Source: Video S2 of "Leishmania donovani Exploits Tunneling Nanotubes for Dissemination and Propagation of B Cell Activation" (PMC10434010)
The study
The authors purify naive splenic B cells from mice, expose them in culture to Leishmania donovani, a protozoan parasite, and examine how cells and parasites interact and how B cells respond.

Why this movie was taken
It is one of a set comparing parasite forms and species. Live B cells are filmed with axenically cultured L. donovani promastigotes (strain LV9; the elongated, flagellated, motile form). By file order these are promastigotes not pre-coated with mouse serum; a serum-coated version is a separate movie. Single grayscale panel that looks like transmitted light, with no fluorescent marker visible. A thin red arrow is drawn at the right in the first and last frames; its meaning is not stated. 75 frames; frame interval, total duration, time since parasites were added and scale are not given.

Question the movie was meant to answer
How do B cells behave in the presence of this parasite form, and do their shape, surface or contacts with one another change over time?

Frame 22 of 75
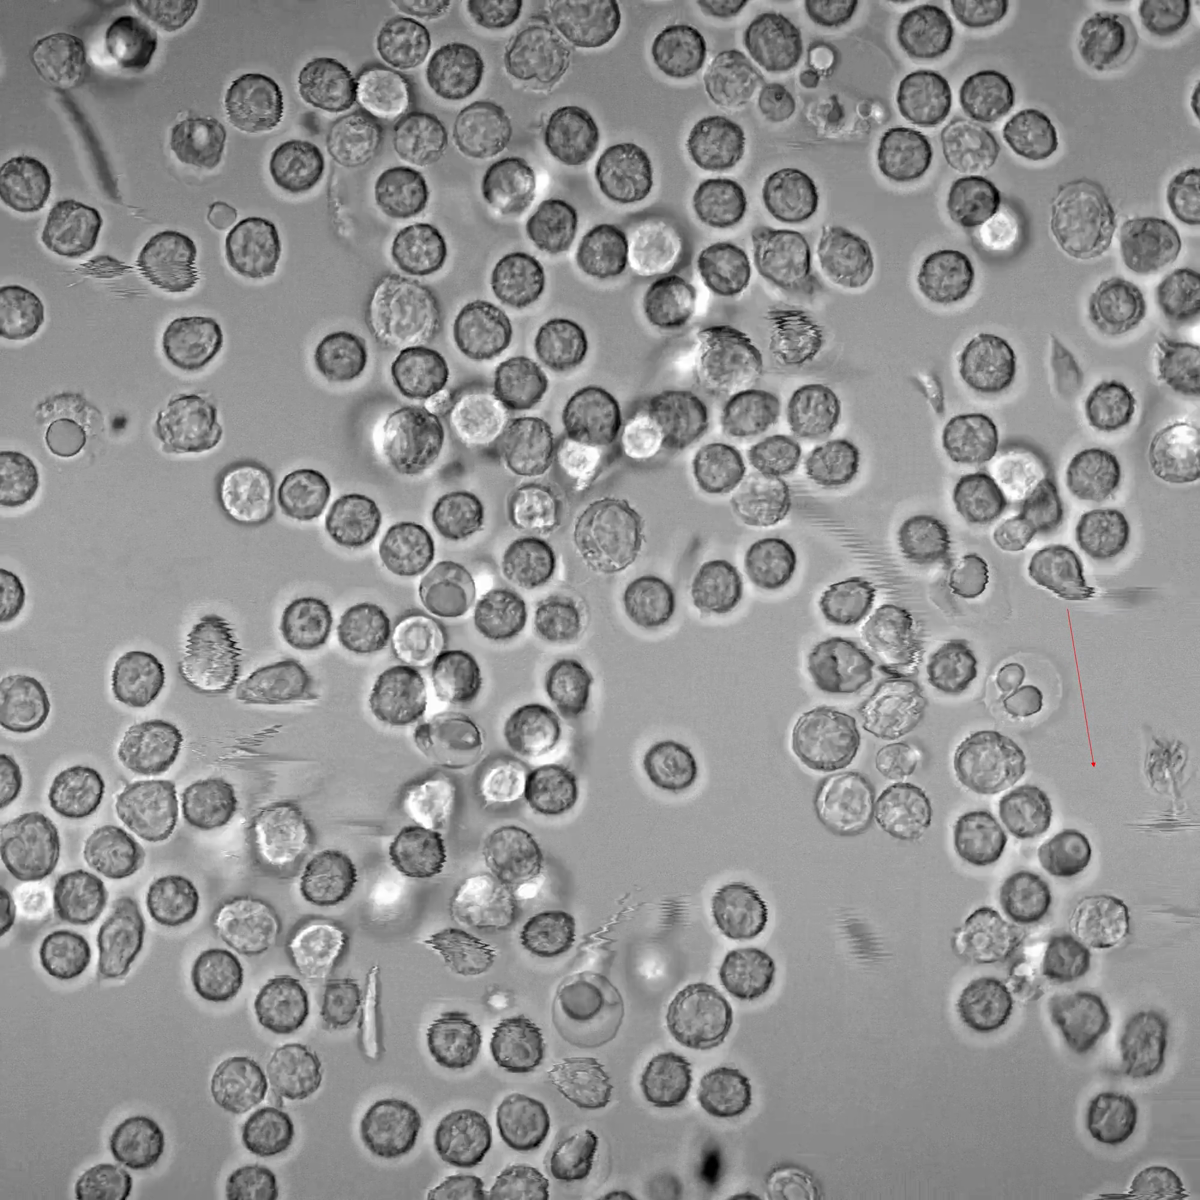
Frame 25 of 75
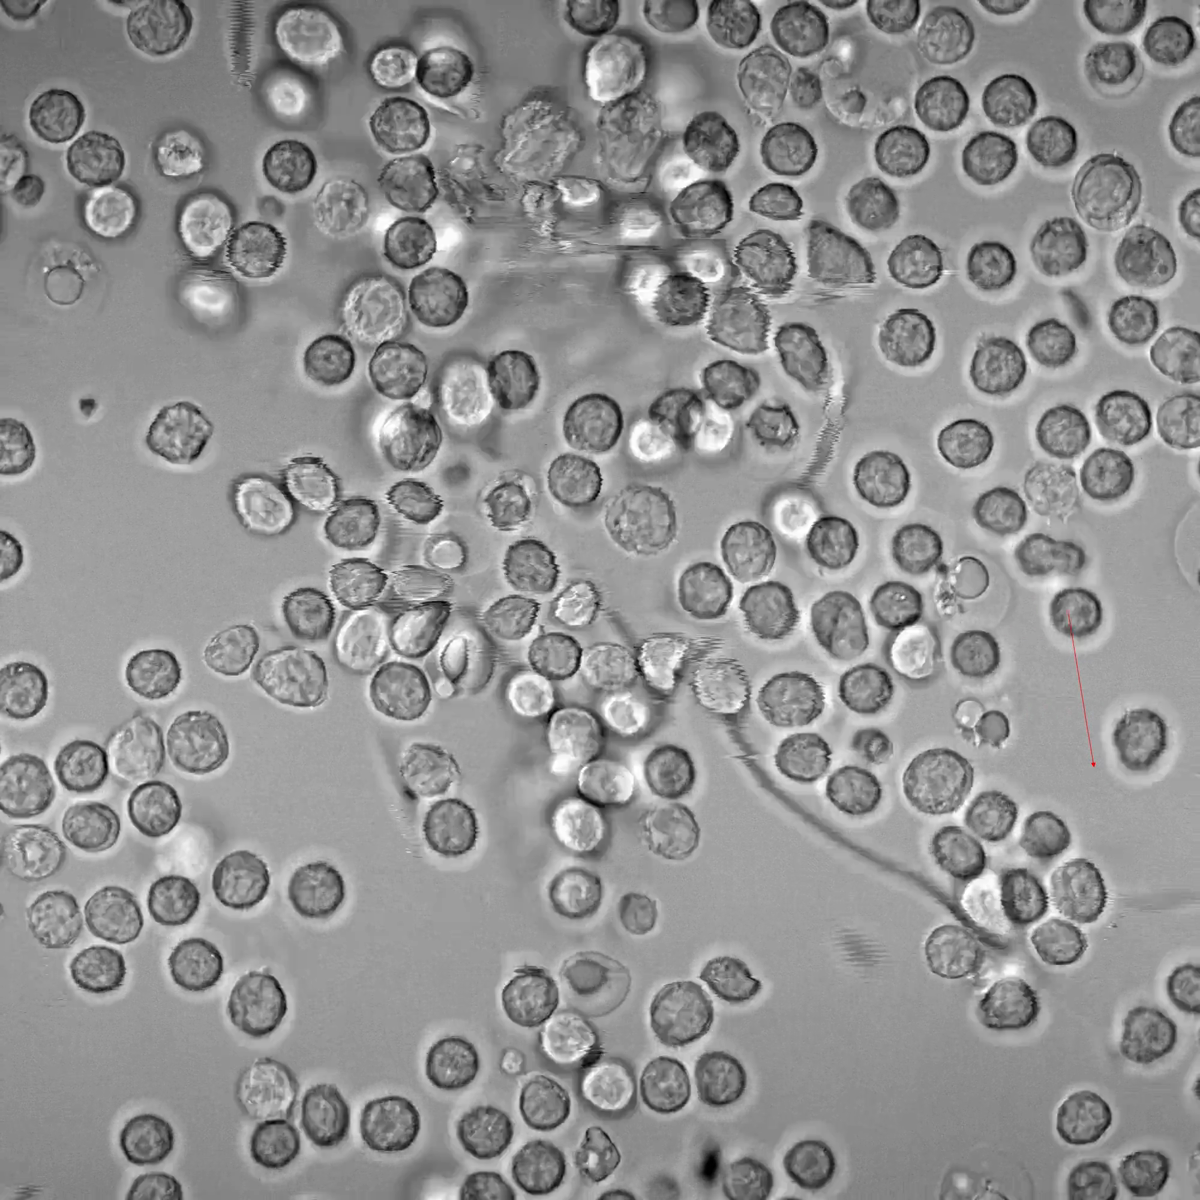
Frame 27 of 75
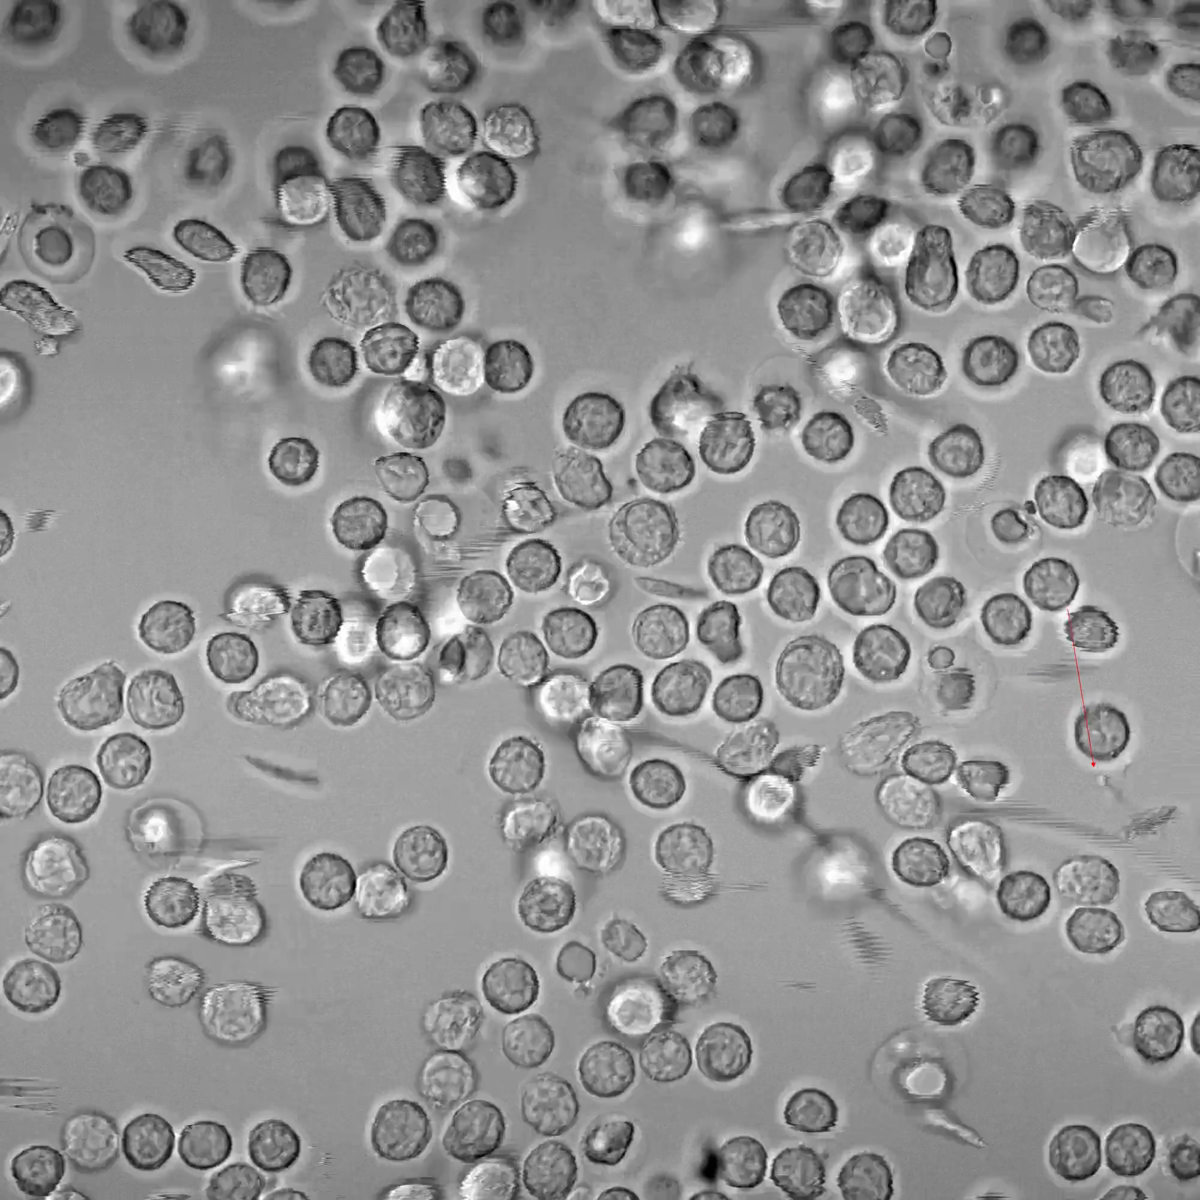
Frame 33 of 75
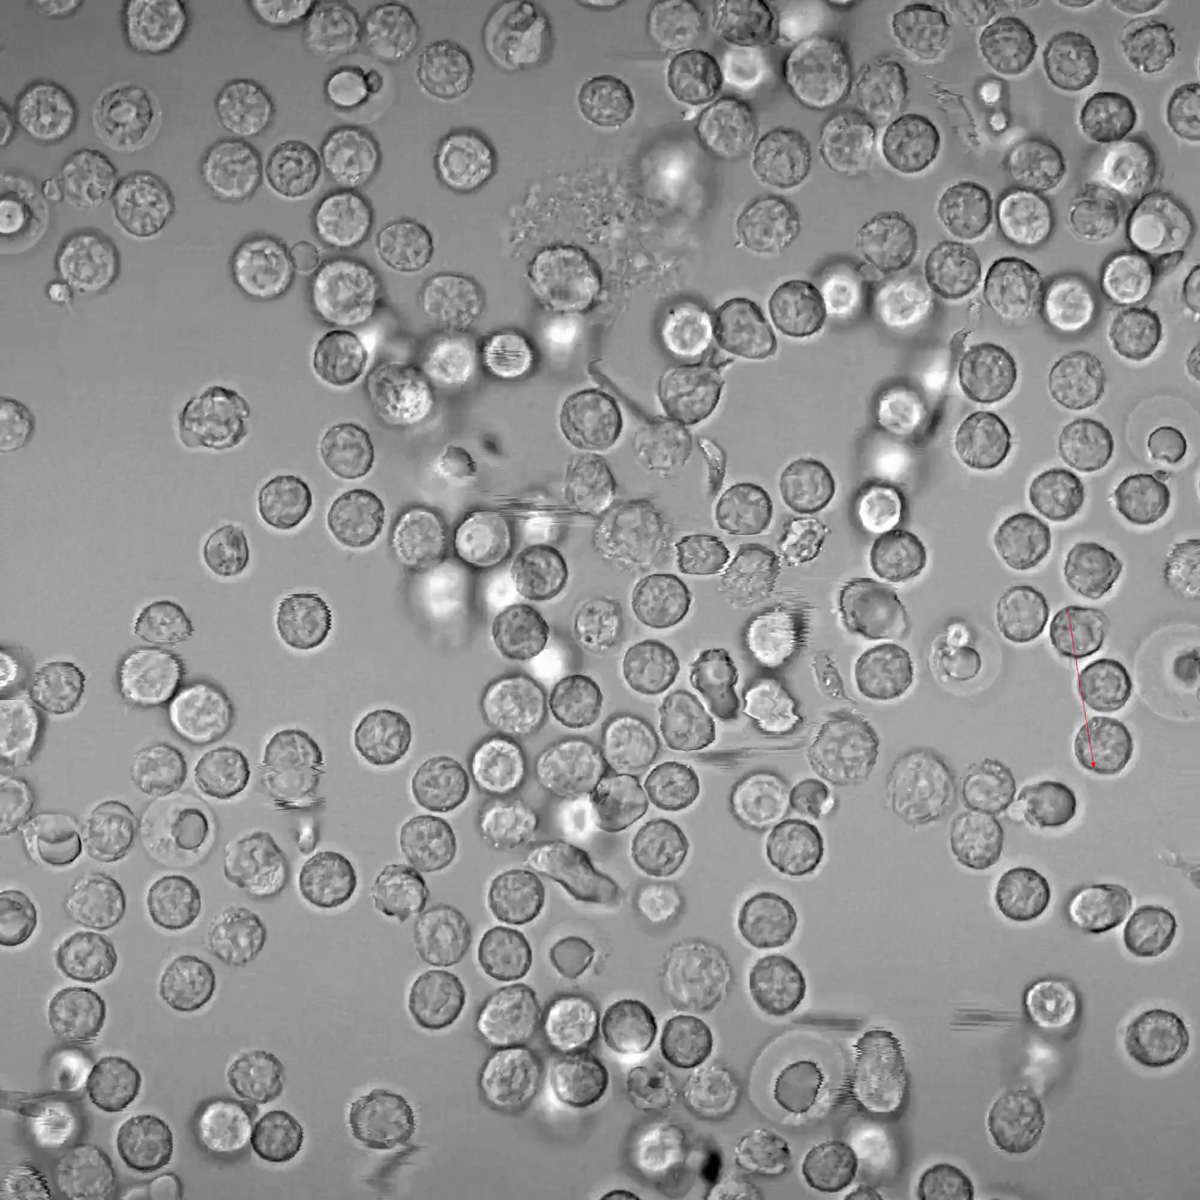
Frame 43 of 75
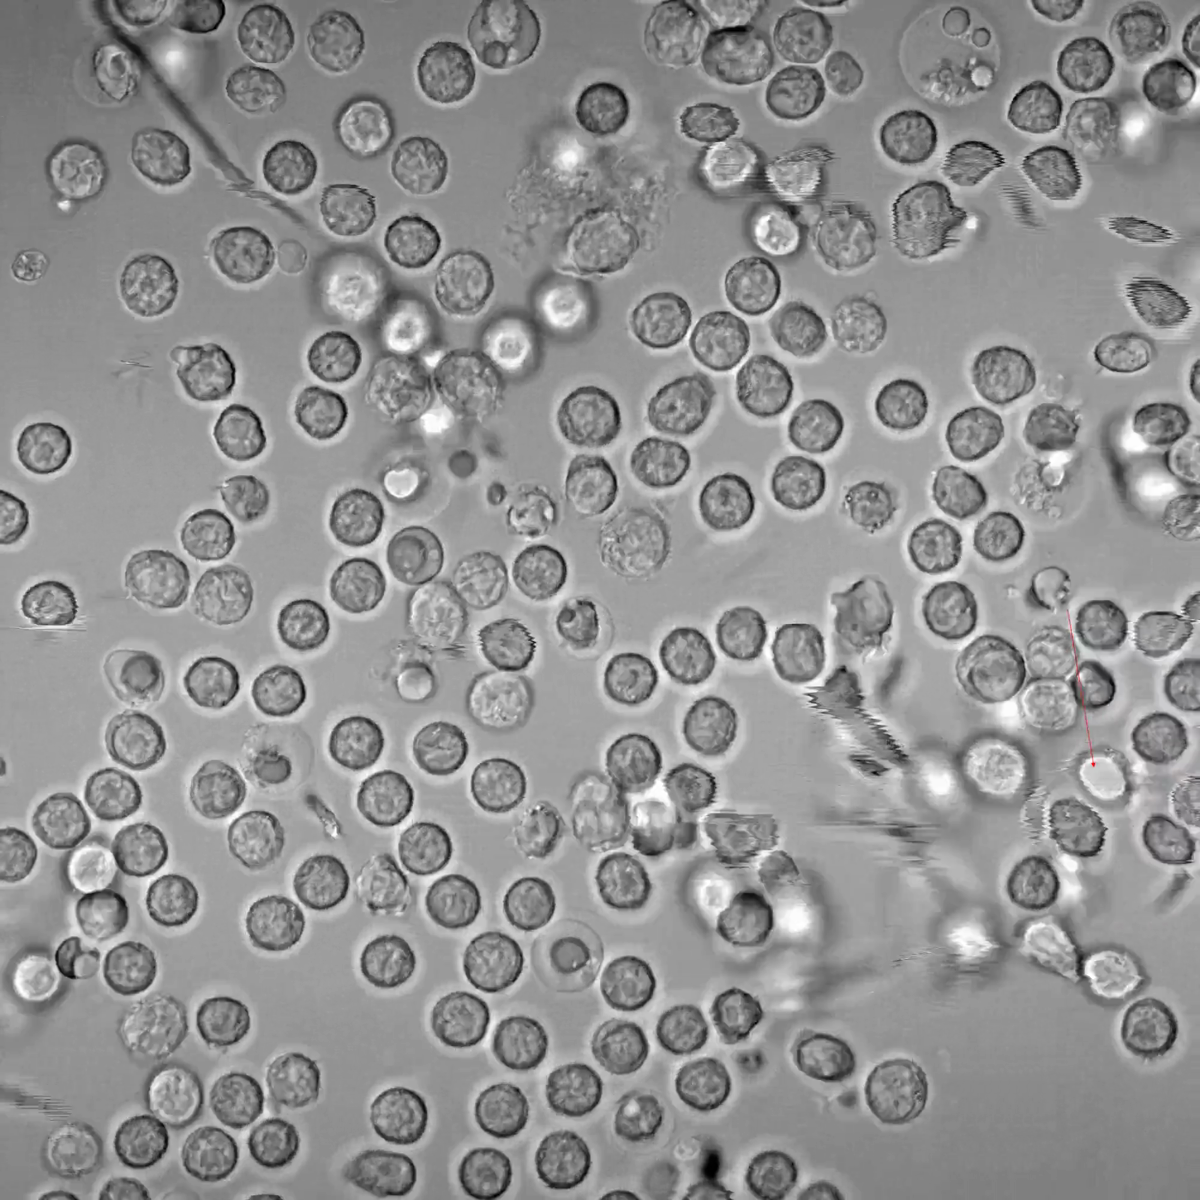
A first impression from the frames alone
The most shape-active B cell lies against a persistent large, fringed cell that the notes left out. Seen: a cell wider than the resting B cells, with granular contents and a ragged rim, stays at nearly the same spot from about frame 17 (possibly 9) to 75. At 22 no obvious B cell occupies the changeable cell's later place. By 24-26 a round B cell lies against the large cell; it is notched at 27 and then lobes, tapers and rounds repeatedly until 75, always about one cell width from it. A similarly placed large granular cell had a parasite-like streak pointing at its edge at 15. Inference: the B cell may be responding to a specific partner (an accessory phagocyte, an activated blast or a damaged cell) rather than to parasites in general. Established: lymphocytes change shape when they form contacts with other leukocytes. This is one pair, and identity across skipped frames is probable, not proven.

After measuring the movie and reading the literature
Shape-shifting B cell beside a large cell
One B cell that repeatedly changes shape does sit beside an unusually large cell in this film, but 24 other tracked cells vary in shape more, and its bulges point at the neighbour no more often than chance, so nothing shows that the large cell causes the change.

The cause cannot be tested here: there are no lineage markers and no parasite-free movie was opened. What follows concerns one pair of cells in one film.

The film shows splenic B cells crowded with swimming promastigotes. The first reader noticed a B cell that keeps changing shape beside a large, fringed cell and proposed that the large cell might be the partner it responds to.

The pair is real. The large cell is about 70 px across, against 54 and 62 px for two neighbours, and stays near one spot from about frame 18 to the end. Its ragged rim is visible all round in sharp frames, although combing exaggerates it in others. The B cell was outlined in all 53 frames from 23 to 75 and alternates between round and notched, tapered or elongated, with aspect ratio above 1.15 in 25 of them.

Two details need correcting. The cells are close rather than touching: the gap is 5 px or less in 3 of 44 frames. And this is not the most active cell: it ranks 25th of 202 tracks, though an earlier and poorer measure ranked it third. A bilobed cell elsewhere is visibly more deformed.

The causal reading is not supported. The longest bulge faced the large cell in 7 of 25 deformed frames, about what chance gives. Other small cells around the same large cell are as round as the rest (1.021 against 1.019), and cells near large cells in general differ little (1.024). The track-level comparison finds nothing but has only five near tracks. Three results lean the other way: the B cell is more elongated when the gap is smaller (rho -0.46), its bulges do face the large cell at 26-28 and 37-39, and it is less round than its fellow neighbours. Elongation narrows the gap by itself and frames are not independent, so I give the correlation little weight. A bright cell above focus at the same place is already hooked or tapered at 21-22, with a parasite-like rod nearby; that it is the same cell is inferred. Parasite contact remains a live rival because parasites were not tracked.

In the Toxoplasma film a similar oversized cell has round neighbours; the other four films do not test the idea.

The paper says of this video only that uncoated promastigotes do not induce connections; its macrophage coculture is a separate experiment. Macrophage contamination of magnetic spleen preparations is documented, and spontaneous polarization of B-lineage cells appears in abstracts. The likeliest account is ordinary lymphocyte shape change beside a chance neighbour of unknown identity.

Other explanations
1. Parasite contact or disturbance (about 17%). For: streaks or rods consistent with promastigotes beside the presumed precursor at 16-22, a faint line near the B cell at 27, streaks at 46 and 58-62. Against: shape change continues with no parasite visible; parasites were not tracked, so this is untested.
2. The large cell (phagocyte, blast or damaged cell) provokes the B cell (about 8%). For: long adjacency, gap correlation, bulges toward it at 26-28 and 37-39. Against: 18 of 25 deformed frames bulge elsewhere, near-contact in 3 of 44 frames, round neighbours of the same large cell.
3. Imaging artefact as the whole explanation (about 5%): focus, combing or overlap in depth. Explains parts of 28 and 33, not the smooth tapering in sharp frames at 38-42 and 54-61.
The large cell's identity is undecided.

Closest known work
PMC10434010 (source; opened): B-cell protrusions with amastigotes, and B cells with deliberately added macrophages. Differs: no shape cycling, no chance large cell.
PMC4531335 (nearest outside paper opened; passages): red pulp macrophages contaminate magnetically sorted spleen cells, 5-10% in B- and T-cell positive selections. Same: a stray phagocyte in a magnetic spleen prep is plausible. Differs: positive selection (untouched preps should carry fewer, inference) and no shape data.
PMC7010256 (not opened, abstract opening only): 10-38% of cultured human leukaemic B cells polarize spontaneously. Same: B-lineage shape change without a partner.
PMC3022012 (not opened, abstract opening only): spontaneous, reversible uropods on Ramos B cells. Same: reversible tapering. Differs: a cell line, antibody-coated.
Left as new: only one undescribed example, a primary mouse splenic B cell cycling in shape among uncoated promastigotes.

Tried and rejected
Gradient-threshold watershed merged packed cells through their halos and was dropped (a check gave no output). Replaced by radial-symmetry detection and closed-path outlines, checked by overlay. The first aspect-ratio measure was compressed; with area moments the visibly elongated frame 55 goes from 1.26 to 1.55. The near/far detection comparison was not redone with area moments; only the track comparison was. Outlines smooth sharp notches, and quality filters drop some strongly deformed cells. Tracking of the B cell before 23 is visual only.

